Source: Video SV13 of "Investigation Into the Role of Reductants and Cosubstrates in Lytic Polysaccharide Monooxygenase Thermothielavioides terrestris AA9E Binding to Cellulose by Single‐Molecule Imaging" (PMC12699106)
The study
The authors image single fluorescently labelled molecules of the fungal enzyme TtAA9E, a copper-dependent LPMO that cuts cellulose by oxidation, on purified algal (Cladophora) cellulose fibrils on glass. They vary buffer, reductant and copper and test what these do to binding.

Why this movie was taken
It shows the enzyme in the PCA/PCD buffer at pH 7.5, which removes oxygen without making hydrogen peroxide; no ascorbic or gallic acid was added. There are no cells. Only the enzyme is labelled (Cy5, shown in grey); the cellulose is not. The enzyme, typically at 50-100 pM, is normally loaded just before imaging. Single-panel TIRF movie, which detects fluorescence close to the glass; 307 frames, 1 per second, about 5 min. No clock or scale bar is visible in the frames. The paper's stills are 31.8 µm wide; it is unsure whether the movie has the same crop.

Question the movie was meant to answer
Where does enzyme signal appear in the field, and does its amount or distribution change over about 5 min?

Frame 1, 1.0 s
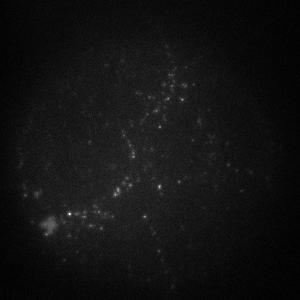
TtAA9E is a fungal enzyme that works on the surface of crystalline cellulose. In AA9 LPMOs generally, a copper ion held by a histidine brace sits on a flat face that lies against the glucan chains. Once reduced from Cu(II) to Cu(I), the copper uses hydrogen peroxide or oxygen to break a glycosidic bond, and reduced enzyme usually binds cellulose more tightly. Here the PCA/PCD system removes oxygen without making peroxide, and no ascorbic or gallic acid is supplied, so little catalysis is expected. PCA is itself a phenol, though, and could perhaps reduce some copper. The movie therefore asks where the enzyme binds, and for how long, when turnover is probably starved.

Binding is already under way. Cy5-enzyme forms discrete spots, many strung in short, beaded lines that probably trace unlabelled Cladophora fibrils, with isolated spots between them that may sit on glass or on stray cellulose. Most spots are dim and could be single molecules; the brighter ones may hold several enzymes. A broad, hazy patch at the end of one chain could be enzyme on a cellulose clump or an aggregate. Illumination fades toward the margins, so sparse signal there does not prove absence of enzyme. One frame cannot distinguish stable binding from rapid exchange.

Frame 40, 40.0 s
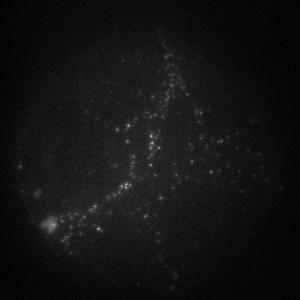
TtAA9E is exchanging on a fixed scaffold. The beaded lines keep their course, which strengthens the case that they trace cellulose fibrils, but the spots along them are largely replaced within several seconds. The brightest spot, beside the hazy clump, holds a steady intensity for 19 s and vanishes within one frame, as expected when one molecule or a small cluster leaves or bleaches. A minority of sites therefore hold signal longer.

New spots need fresh arrivals, or Cy5 recovering from a dark state; losses could be unbinding, bleaching or blinking. Sliding cannot be told from release and rebinding at this sampling.

Occupancy also rises modestly: the network's signal above nearby background is about a quarter higher at 40 s than at the start. By 33–40 s the line running from the clump is more continuous, and a second row beside its upper part, sparse earlier, holds several enzymes. With enzyme probably loaded just before imaging, binding may still be approaching equilibrium. The clump persists without a lasting gain while the fibrils fill, so it is probably a pre-existing deposit or aggregate rather than a cellulose knot gathering fresh enzyme. Substantial binding therefore occurs without added ascorbic or gallic acid.

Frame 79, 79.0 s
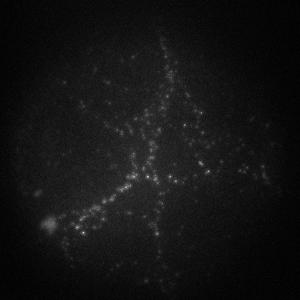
TtAA9E keeps loading onto a branched cellulose network, and the network's layout is now easier to read. By 73–79 s enzyme beads the oblique line out of the clump almost continuously up to a junction. From there, rows run up, down and, most clearly at 73 s, sideways, where at 40 s there were mainly gaps and scattered spots. Some spots I called isolated were therefore probably on sparsely occupied fibrils rather than on glass. Arrivals outpace losses: the signal along the network at 79 s is about 1.3 times that at 40 s, although exchange also lights different sites at different times.

The swelling and merging of spots around 52–67 s is defocus, not aggregation or release; individual molecules cannot be counted there, but the summed light along the network shows no collapse, so enzyme was not lost. Once focus returns, enzyme lies along the same paths. Most spots again differ between 73 and 79 s, but two bright ones near the clump appear at the same positions in both, consistent with a longer-held minority or with quick reoccupation. The clump shows no gain, so it does not follow the loading of the fibrils.

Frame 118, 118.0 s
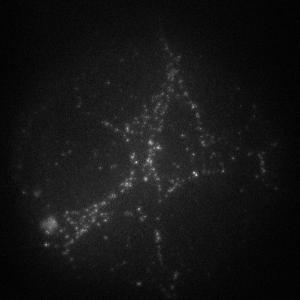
TtAA9E now decorates more of the cellulose network, and the total rises while individual spots keep turning over. Signal along the network is about 1.3 times that at 79 s, with no jump when focus sharpens near 108 s, so the gain reflects bound label rather than sharper spots. Near the clump, parallel beaded rows resolve again after refocusing; similar rows were visible in the first 20 s, so enzyme is refilling existing fibrils rather than prying a bundle apart. The descending branch is also more continuous at 118 s than at 79 s. By contrast, the main oblique line peaks around 92-111 s and then dims, and a curved side row fades, so occupancy does not rise everywhere.

One spot below the oblique line appears at 82 s, stays bright through 113 s and drops within a second to a dim remnant. This probably reflects a longer-bound cluster that lost a member, or whose label partly bleached, although repeated binding at one favourable site remains possible. The clump brightens only slightly.

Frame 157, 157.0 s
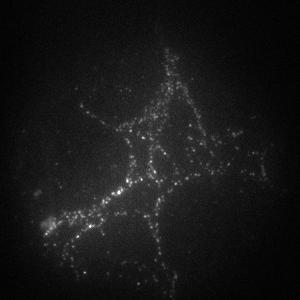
TtAA9E keeps revisiting the same cellulose network, and by 151-157 s nearly every branch carries beaded enzyme. The descending branch is filled almost from the junction downward, whereas it had gaps at 118 s. The upper side row shows at 137 s, thins at 144 s and returns along the same path by 151 s, as expected for exchange on fixed fibrils.

The main oblique line, which had dimmed, brightens again from 137 s, so that decline was not lasting loss of sites. Fresh enzyme from solution probably replaces what bleaches or leaves. The network as a whole pauses between about 120 and 145 s and then climbs again, ending about a fifth above its level at 118 s. Refocusing near 138 s makes spots crisper without raising this total, so the gain is real.

A minority persists: one spot beneath the curved row below the clump lasts from before 137 s to about 157 s and then disappears within two seconds, and another on the clump's edge holds from 144 s, through long binding or rapid reoccupation. The clump gains some signal, partly as such discrete spots at its edge. The spaces between fibrils stay sparse, favouring cellulose-selective binding over general sticking to glass.

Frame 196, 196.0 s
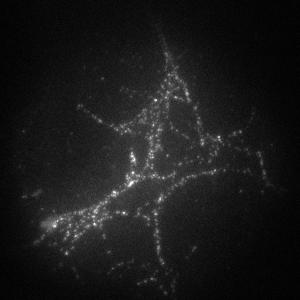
TtAA9E is now accumulating on the cellulose faster than before: signal along the network is about a third higher at 196 s than at 157 s. The gain is shared by the core, where the main oblique line and the vertical strand brighten, and by outer branches. By 189-196 s the arc running from the descending branch toward the far side is beaded almost without gaps, and a thin extension above the apex is easy to follow from 183 s. Arrivals outpacing losses on existing cellulose is the simplest cause.

Elsewhere signal is lost: the upper part of the strand joining the main oblique line to the upper side row loses its few spots between 189 and 195 s and is dark at 196 s, while its lower part stays bright. Loss in steps suggests unbinding or bleaching on a sparsely occupied fibril; a loose stretch leaving the TIRF field is possible but no sideways movement is seen, and I cannot call it cellulose cutting.

Some sites are favoured. On the oblique line, one bright position recurs from 157 through 189 s with varying intensity, and another on the adjoining strand from 163 s onward, probably through repeated occupancy or several enzymes at one patch. The persistent spot beneath the curved row is gone by 163 s. The clump does not grow in this interval.

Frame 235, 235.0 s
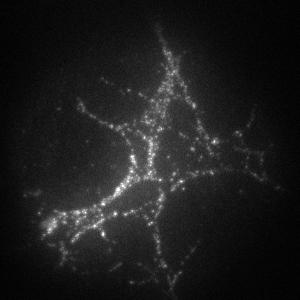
TtAA9E refills the stretch that went dark, showing that the cellulose there was not lost. By 203 s enzyme again beads the strand between the main oblique line and the upper side row, along its old course, and it stays occupied through 235 s. That argues against cutting; a temporary gap in occupancy, through unbinding or bleaching followed by new binding, fits better.

This is the fastest net accumulation so far: network signal rises by about a third between 196 and 235 s and stands at over four times its starting level. The upper oblique line becomes nearly continuous from 222 s, and the neighbouring vertical strand holds a dense bright stretch from 209 s, though its individual spots keep changing. Bundled fibrils probably offer more binding faces there. Thin outer fibrils are sampled too: a small loop on the far side and a fork below the descending branch are clear by 229–235 s.

The rise is unlikely to be brighter illumination, because isolated spots away from the network keep similar intensity and the empty surroundings brighten little. The clump turns brighter and more spotted around 229–235 s, as if enzyme now settles over or around it.

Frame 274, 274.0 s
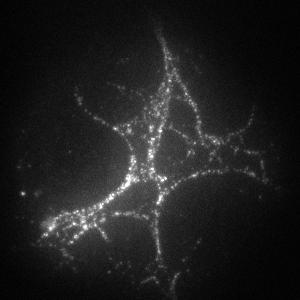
TtAA9E keeps accumulating on the cellulose network, with signal about a sixth higher at 274 s than at 235 s, while one stretch cycles through loss and refilling. The upper part of the strand joining the main oblique line to the upper side row loses its beads from about 240 s and is dark by 245 s. It is beaded again at 249–251 s, dark at 255 s, and carries enzyme along the same course by 271–274 s. Its lower part stays bright throughout. This supports temporary loss of occupancy rather than cutting: a thin fibril holding only a few enzymes that each stay for seconds will often be empty. A loose stretch moving in and out of the TIRF field remains possible, but its path does not visibly shift.

Occupancy around the junction changes too. From 261 s, enzyme traces the arc almost without gaps into the descending branch, and a short curved strand beside the vertical one becomes clear. Meanwhile a slanting link between the vertical strand and the upper side row fades after 248 s. Enzyme is probably sampling neighbouring fibrils, although slight local flexing could contribute.

The clump area stays brighter and more spotted than before 230 s, so enzyme is now adding to it.

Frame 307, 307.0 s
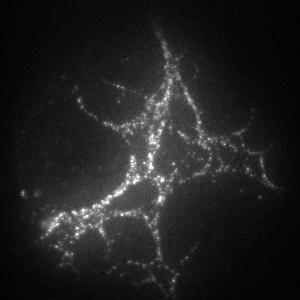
TtAA9E ends the movie still exchanging on the same cellulose network and still gaining slowly: signal is about a twelfth higher than at 274 s and nearly six times its starting level. The upper part of the strand joining the main oblique line to the upper side row thins after 277 s and stays mostly dark to 285 s, though one bead at its lower end persists. A faint line shows briefly at 286 s, beads spread upward from the lower part during 290–299 s, the strand is beaded again by 301 s, and it is interrupted once more at 307 s. Such piecemeal changes fit enzymes coming and going on a thin fibril. The refilled strand follows its old course, so flexing out of the TIRF field is not needed, although the brief faint line could reflect it. Lasting cutting remains unsupported.

The arc breaks near the descending branch at 285 s, refills by 301 s and thins again at 307 s, when enzyme also traces a link curving up from it. Rows around the lower fork connect more fully too.

Over five minutes, enzyme stays concentrated on cellulose and its coverage both broadens and densifies. Arrivals exceed losses to the end, though more slowly than around 200–235 s; no catalysis is shown.

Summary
TtAA9E is a copper enzyme that docks on crystalline cellulose, and here it binds with oxygen being scavenged and no ascorbic or gallic acid added. At 1 s, Cy5-enzyme forms sparse spots in short rows. By 79 s the rows outline a branched network, probably of unlabelled fibrils, and by 157 s most branches are beaded. By 235 s the oblique line from the clump and the vertical strand are nearly continuous, and enzyme is still accumulating at 307 s.

Most individual spots change within several seconds while the paths persist, so the network fills through turnover, with arrivals outpacing losses. Unbinding, bleaching and blinking all could contribute to those losses; a minority of sites hold signal for tens of seconds, through long binding or reoccupation. One thin strand's upper stretch is dark around 195–200, 245, 255 and 279–285 s and refills along the same course, so its cellulose was not lost. No cutting is shown.

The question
The movie answers both parts. Enzyme signal lies mainly along a branched network and its clump, with sparse spaces between (157, 235 and 307 s), consistent with selective binding to cellulose, though the cellulose itself is not imaged.

The amount rises throughout. Network signal above nearby background grows about 1.6-fold by 79 s, 2.6-fold by 157 s, 4.6-fold by 235 s and 5.8-fold by the end, fastest between about 157 and 235 s and slower afterwards. Focus shifts change spot sharpness but do not create this trend; empty surroundings brighten little and isolated spots do not brighten, so illumination or display scaling is an unlikely cause. Both outer branches and the core gain. Signal is not a molecule count, because bleaching and overlapping spots are uncorrected.

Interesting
First, spots turn over in seconds, yet binding builds over minutes and speeds up midway. A single fast-exchanging population at constant supply should level off quickly. Spots do appear to last longer late on, on average about 3.8 against 2.4 s, but crowding and sharper focus inflate that and it is too small alone to explain the rise. Slow delivery, tighter binding, or longer-lived Cy5 as oxygen falls may contribute. Another no-reductant PCA/PCD movie from this paper, showing the same network, starts well filled and stays nearly flat after an initial drop, so a steady rise is not inevitable in this buffer. Pre-equilibrating the scavenger, varying laser power and tracking dwell times would separate these.

Second, the strand's upper stretch repeatedly empties while its lower part stays bright. Chance emptying of a thin fibril holding few enzymes is my favoured reading, since beads are lost in steps and the course does not shift; a loose segment leaving the TIRF field is not excluded. Separately labelled cellulose would test it.

Third, the clump barely changes over the first 80 s while the fibrils fill, and it is also prominent in an ascorbic-acid movie of this field with little fibril binding. It is therefore probably a lasting deposit or aggregate, over which enzyme collects later. Imaging the field before adding enzyme would tell.

Fourth, enzyme is densest on the oblique line and vertical strand (235 and 307 s). Bundled fibrils may offer more surface, some faces may bind better, and illumination is uneven. Atomic force microscopy of the same fibrils could normalise binding to exposed surface.

